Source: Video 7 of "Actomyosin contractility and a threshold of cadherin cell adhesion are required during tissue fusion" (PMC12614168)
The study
The authors dissect the midface of mouse embryos, culture it as a living explant and film F-actin where two facial outgrowths, the medial and lateral nasal processes, meet to form the upper lip. They also use inhibitors and mouse mutants to test the roles of actomyosin contractility, cell death and cell-cell adhesion.

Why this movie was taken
It is the drug-treated member of a pair; Video 6 is the DMSO control. A wild-type explant at the 10 tail-somite stage (roughly E10.5) was treated with Y-27632 (20 µM), a ROCK inhibitor used to lower actomyosin contractility, from 1 h before imaging and throughout. The single channel (pale cyan-white) is SiR-Actin, a live F-actin probe. Single panel, 3D rendering of confocal stacks, 40× oil objective. The printed clock (h:mm:ss) runs from 0:00:00 to 10:01:25; frames appear to be about 20 min apart. Scale bar 20 µm. SiR-Actin signal rises over time and display thresholds were adjusted during the movie, so brightness is not directly comparable between frames. The processes are not labelled in the frames.

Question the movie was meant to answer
With ROCK inhibited, how is F-actin organised over time, and what happens to the tissue where the two processes meet?

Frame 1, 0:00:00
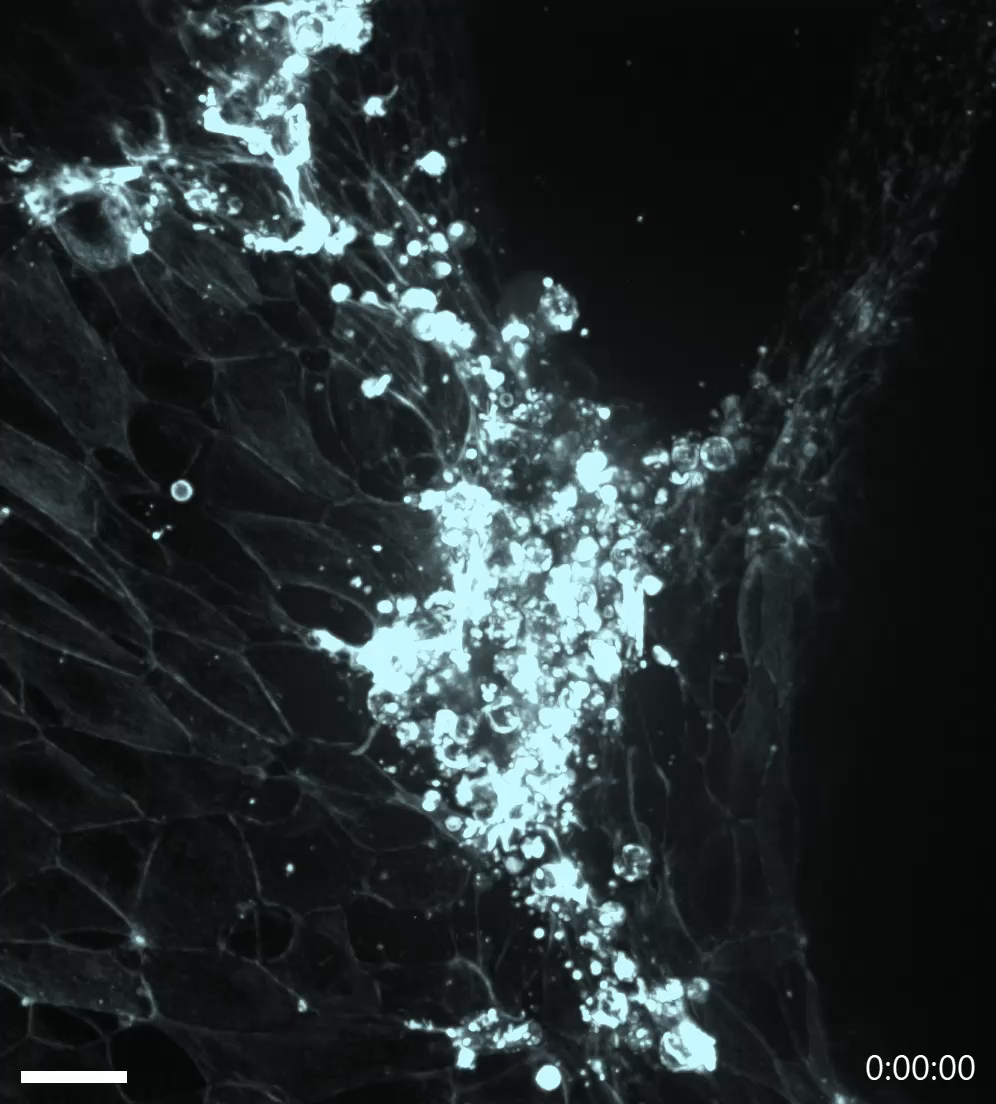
The outgrowths meeting here are the medial and lateral nasal processes, each a mesenchymal core covered by epithelium, with large, flat periderm-like cells probably forming the outermost layer. Normally the epithelia touch, adhere and form a seam that is then removed so that mesenchyme becomes continuous across the lip. Cell death, extrusion, migration and actomyosin contraction are all candidate ways of clearing it; in the secondary palate, the seam is removed even without apoptosis but not properly without epithelial myosin (PMC9188751). ROCK promotes contraction by raising myosin light chain phosphorylation, directly and by inhibiting myosin phosphatase, so Y-27632 tests whether pulling by the epithelium is needed to close and remodel the junction.

After an hour in drug, the processes already meet below an open notch. The broad surface on one side is an intact sheet of flattened cells, many 30–40 µm long, outlined by thin junctional F-actin; the narrower flank opposite shows fainter outlines. The junction line itself is crowded with intensely labelled round bodies, mostly 2–6 µm across, some ring-like. These are probably apoptotic fragments and shed cells, which suggests cell death or extrusion there, though SiR-Actin alone cannot prove it and dying cells may take up excess probe. They also hide the epithelium beneath. I see no continuous actin cable running along the seam, where the paired DMSO explant already has thin strands and far fewer bodies. With one explant each and this much debris, I can't attribute that to ROCK inhibition.

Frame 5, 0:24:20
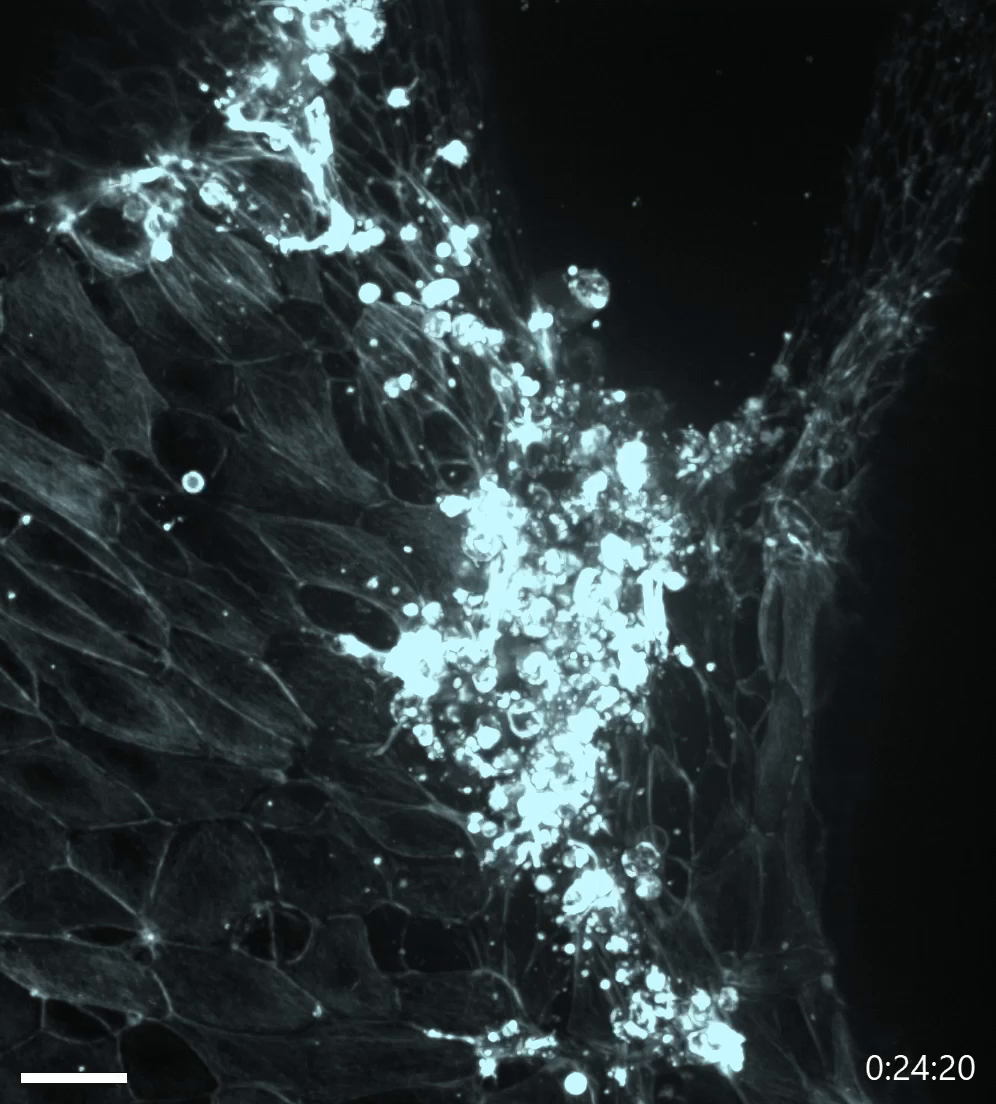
The flattened surface cells still hold together as a sheet and keep fine actin bundles despite ROCK inhibition. Parallel filaments now stand out inside many of them, mostly along the long axis, and near the notch they run toward the junction. Much of this is probably SiR-Actin loading and display scaling, so I wouldn't call it new assembly. Their presence does suggest that ROCK loss has not dissolved all bundled F-actin. Other myosin kinases such as MRCK, or formin-built actin, could sustain it, but filaments alone do not show that the cells are pulling.

The same cell outlines persist without obvious neighbour exchange. Tissue beside the junction has shifted about 5 µm, against 2–3 µm farther into the sheet, which could be slight stretching or just explant drift and tilt.

The junction has not visibly closed: the notch remains open and the debris belt is about as wide. Individual bodies have rearranged within it. Of two ring-like bodies side by side at the notch, one has become a cluster of smaller pieces while the other still looks like a ring, consistent with continued fragmentation of dying cells at different stages.

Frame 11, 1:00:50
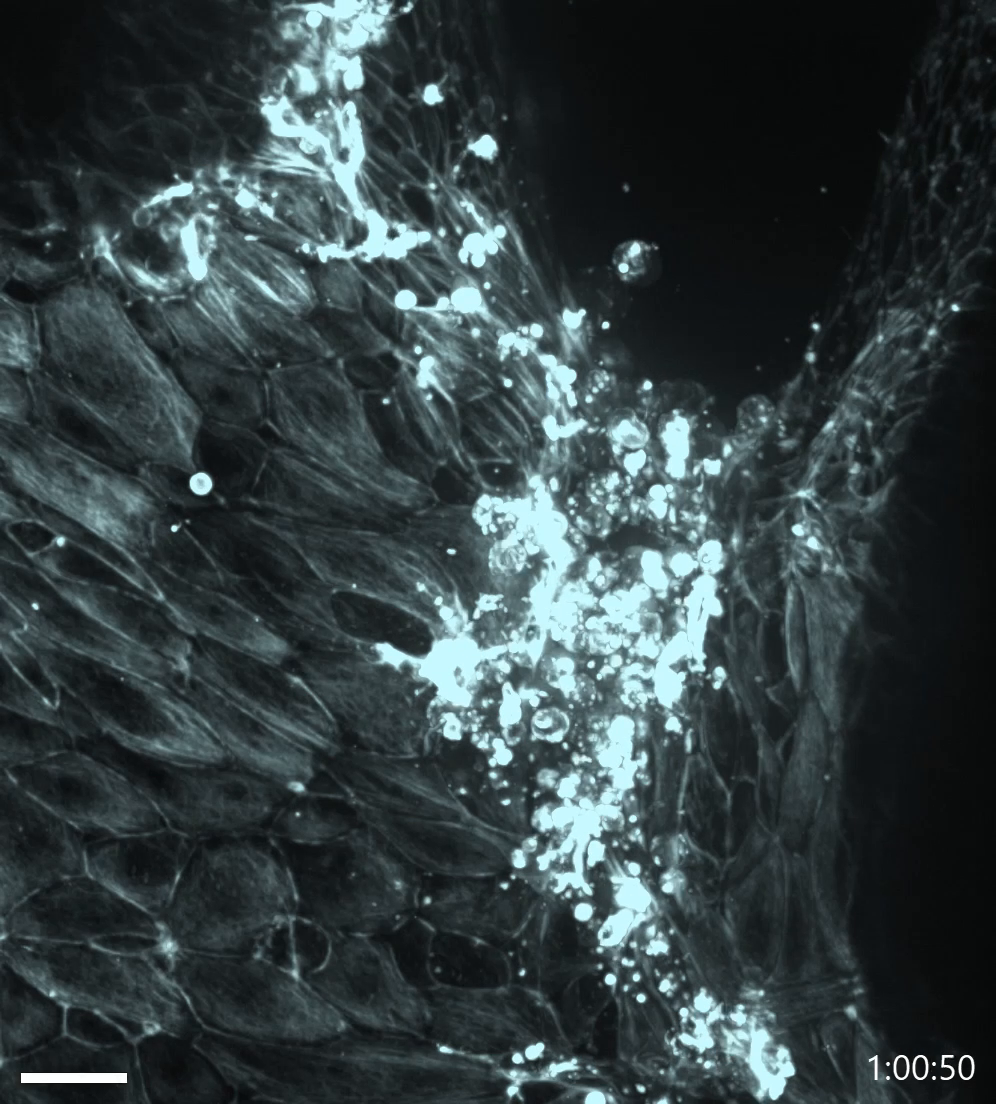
With ROCK inhibited, the two processes stay in contact without visibly closing the notch or joining into one continuous surface. The broad sheet and the narrow flank shift about 3–8 µm in the same direction, so landmarks on either side stay about 70 µm apart. At notch level, cells far from the junction move about as much as those beside it, so there the stretch I considered earlier looks more like drift. Lower in the sheet, cells beside the junction still move 7–8 µm against 3–4 µm farther away, so tilt, rotation or some stretching remains possible.

The dying material is turning over: the debris belt has loosened, with darker gaps between clusters, and several faintly outlined, granular spheres about 6–8 µm across sit at the notch. They may be swollen late apoptotic bodies. Fragmentation, dispersal or uptake by neighbours could explain the thinning, though display scaling may contribute. If this is death and shedding, it continues without normal ROCK activity.

The flattened cells keep their neighbours and their long-axis bundles. Transverse bundles are also clearer low on the flank, but no cable links the two processes.

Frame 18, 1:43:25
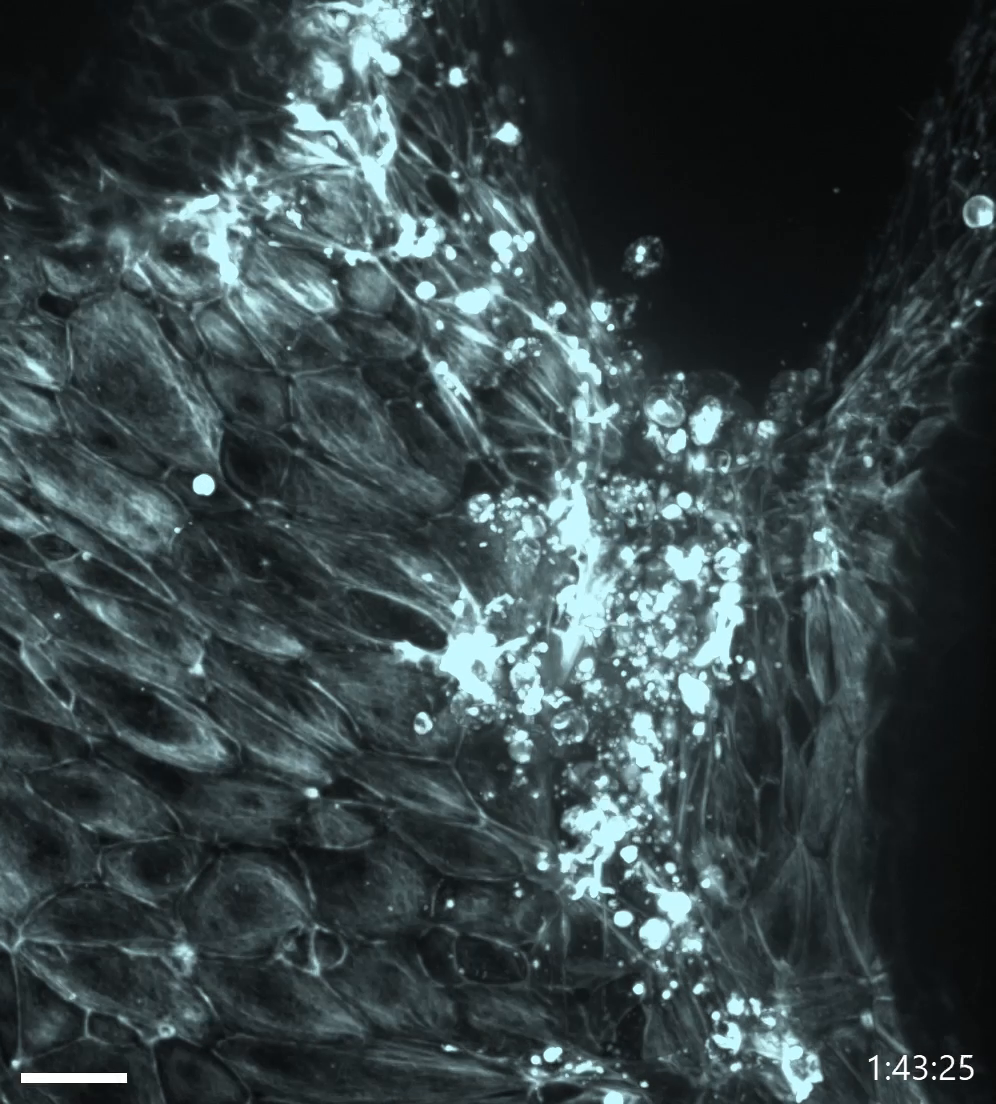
With ROCK inhibited, the processes remain in contact with the notch still open, while the dying material continues to break down. Over 43 minutes both surfaces move about 3–6 µm the same way, so most of this is again drift, with no net approach.

The dark gap within the debris belt just below the notch has filled with fine granules, and a faint granular sphere at the notch has given way to smaller pieces. Late apoptotic fragmentation probably explains this, though bodies may also have shifted from another depth. As large bodies thin out, a streaked, fan-shaped actin structure shows among them at the edge of the broad sheet; it could be a spreading cell, a collapsing corpse or actin lying along the seam.

The flattened cells keep their neighbours, and bundles near the junction stand out more. Some converge on an intensely labelled star-shaped body. A dark oval cell beside it keeps its size, about 20 µm long and 6–7 µm wide, so the converging bundles are not visibly squeezing that neighbour. The star-shaped body may be a dying or extruding cell with its neighbours' actin anchored around it, but I see no closure there in drug.

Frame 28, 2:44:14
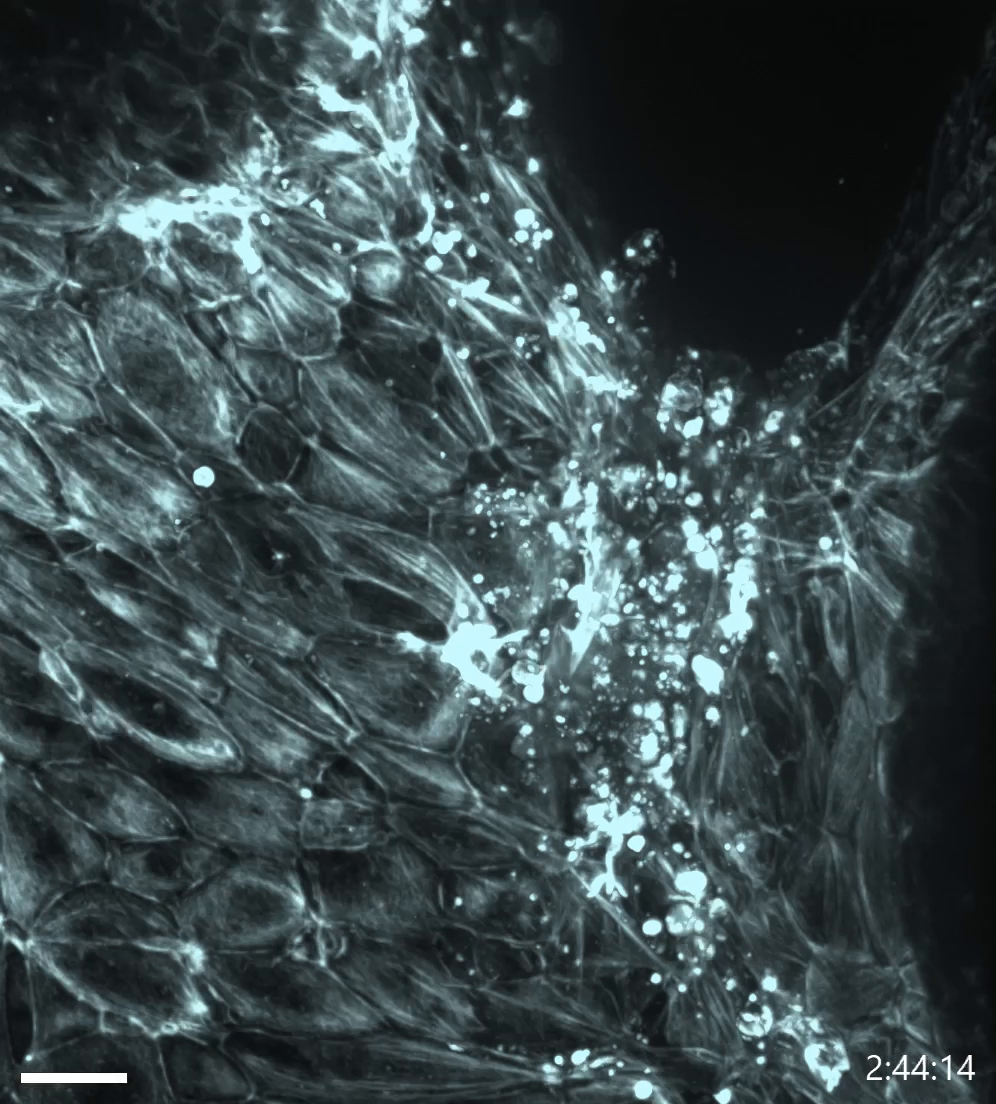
With ROCK inhibited, the dying material at the junction continues to break down and thin, but the processes do not move closer together. Clusters of bodies several micrometres across beside the junction have become fine granules, leaving wider dark gaps. Late fragmentation, uptake by neighbours or washing away could explain this, so debris loss alone evidently does not close the notch. The flank drifts about 3–5 µm outward while the sheet beside the junction shifts only 0–2 µm that way, so if anything the sides part by 2–3 µm.

As the debris thins, two ragged actin streaks show, running along the seam: one about 35 µm long at the edge of the broad sheet, a shorter one at the edge of the flank, with nearly 30 µm of debris between them. They may be remnants of seam actin or collapsed cells. The paired DMSO explant has by now a continuous, thick bundle along its seam, which these do not match.

Actin in the surviving epithelium becomes more structured. Along the upper border of the broad sheet, separate intense clumps merge over roughly 40 minutes into a ragged band about 25 µm long, and on the flank just below the notch bundles now radiate from compact foci. Both may be residual contractile or adhesive remodelling in drug, or crumpling around dying cells.

Within the sheet, one dark angular cell becomes rounder, possibly because an overlying cell is retracting. The dark oval beside the star-shaped body again keeps its width.

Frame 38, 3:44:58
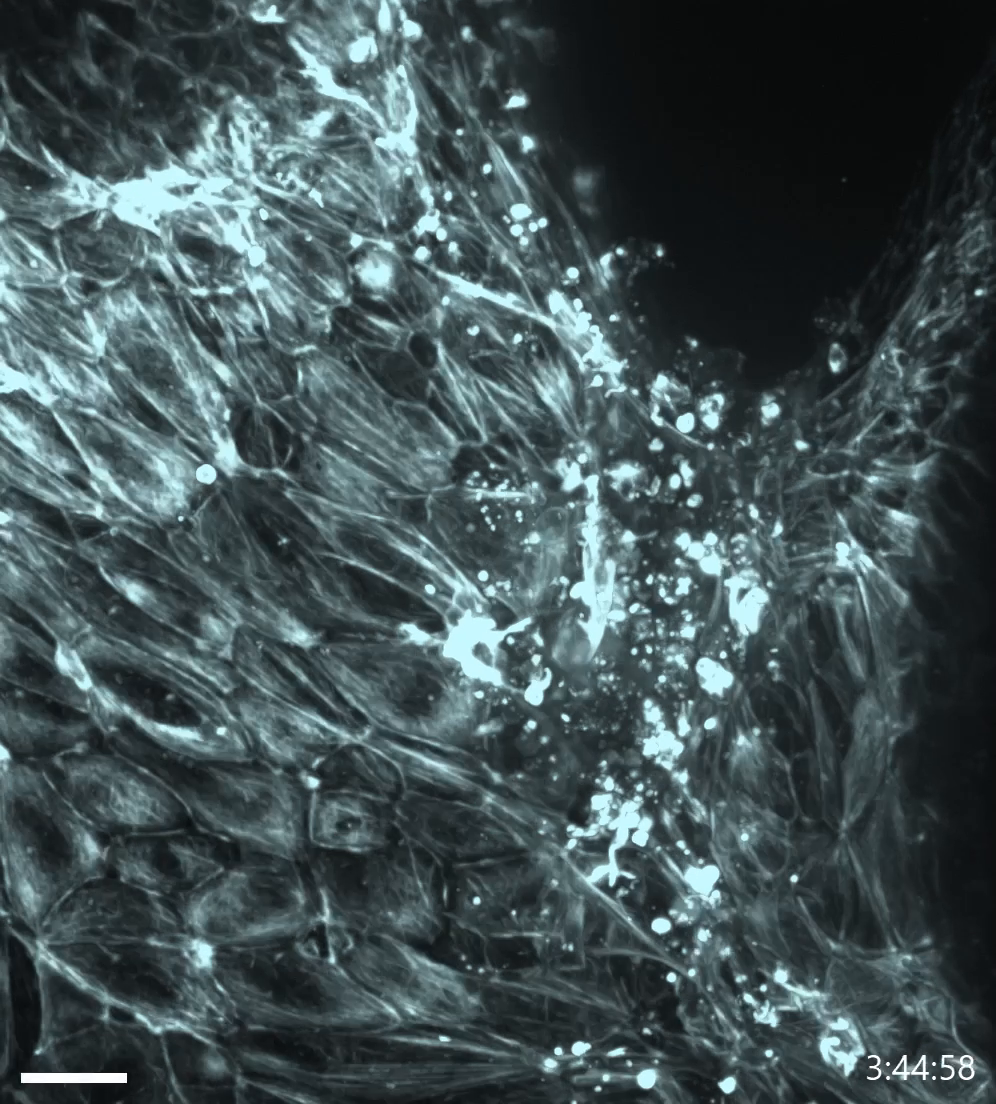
With ROCK inhibited, the surviving epithelium keeps building and gathering actin bundles without drawing the two processes together. The tissue barely drifts this hour, giving a cleaner test: the star-shaped body and the bundle focus on the opposite flank stay about 70 µm apart, and the notch remains open.

Within the upper sheet, bundles gradually converge on a new bright focus between neighbouring cells, beside the dark rounded cell, which itself gains a fan of filaments. The ragged border band condenses into a wedge with bundles radiating from it. Display scaling could brighten existing filaments, but this changed arrangement suggests real remodelling. Residual myosin activity could pull the bundles together; ROCK-independent assembly or collapse of overlying cells could also contribute. Foci confined to local groups of cells might explain why no tissue-scale closure follows, but this movie does not measure tension.

At the junction, large bodies continue to thin into granules, probably through late fragmentation or uptake, exposing more faint tissue beneath. No cable spans the processes.

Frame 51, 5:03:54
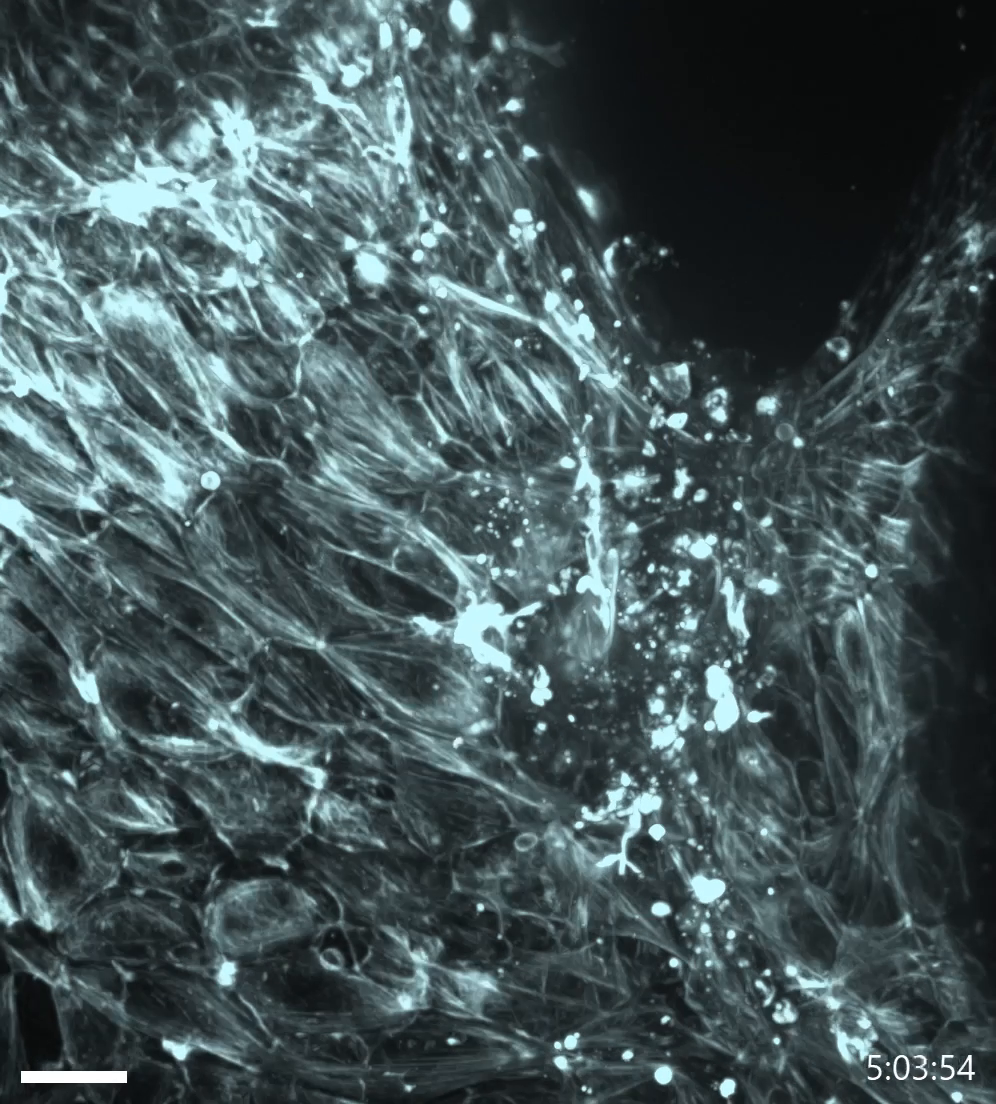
With ROCK inhibited, the outermost flattened cells seem to be losing their hold on one another in the lower part of the broad sheet, while the processes still do not draw together. The square cell there becomes slanted and ends as a crumpled patch, several neighbours lose their outlines, and one persists as a rounded cell edged by dark gaps. A denser mesh of filaments shows around them. I said these cells kept their neighbours; here that no longer clearly holds. The change builds gradually, then sharpens between the last two images, about 20 minutes apart, when an intense band about 20 µm long appears nearby. Probably periderm-like cells are retracting or shedding and exposing the epithelium beneath, although tilt changing the rendered depth could also hide outlines. The paired DMSO explant also loses most of its surface outlines by about five hours, so this need not be an effect of ROCK inhibition.

The star-shaped body and the flank's bundle focus remain at least 70 µm apart. Bundles on both notch margins are clearer, but roughly 25 µm of debris-strewn tissue separates them, so I see no convincing continuous cable. Debris keeps thinning, again without closure.

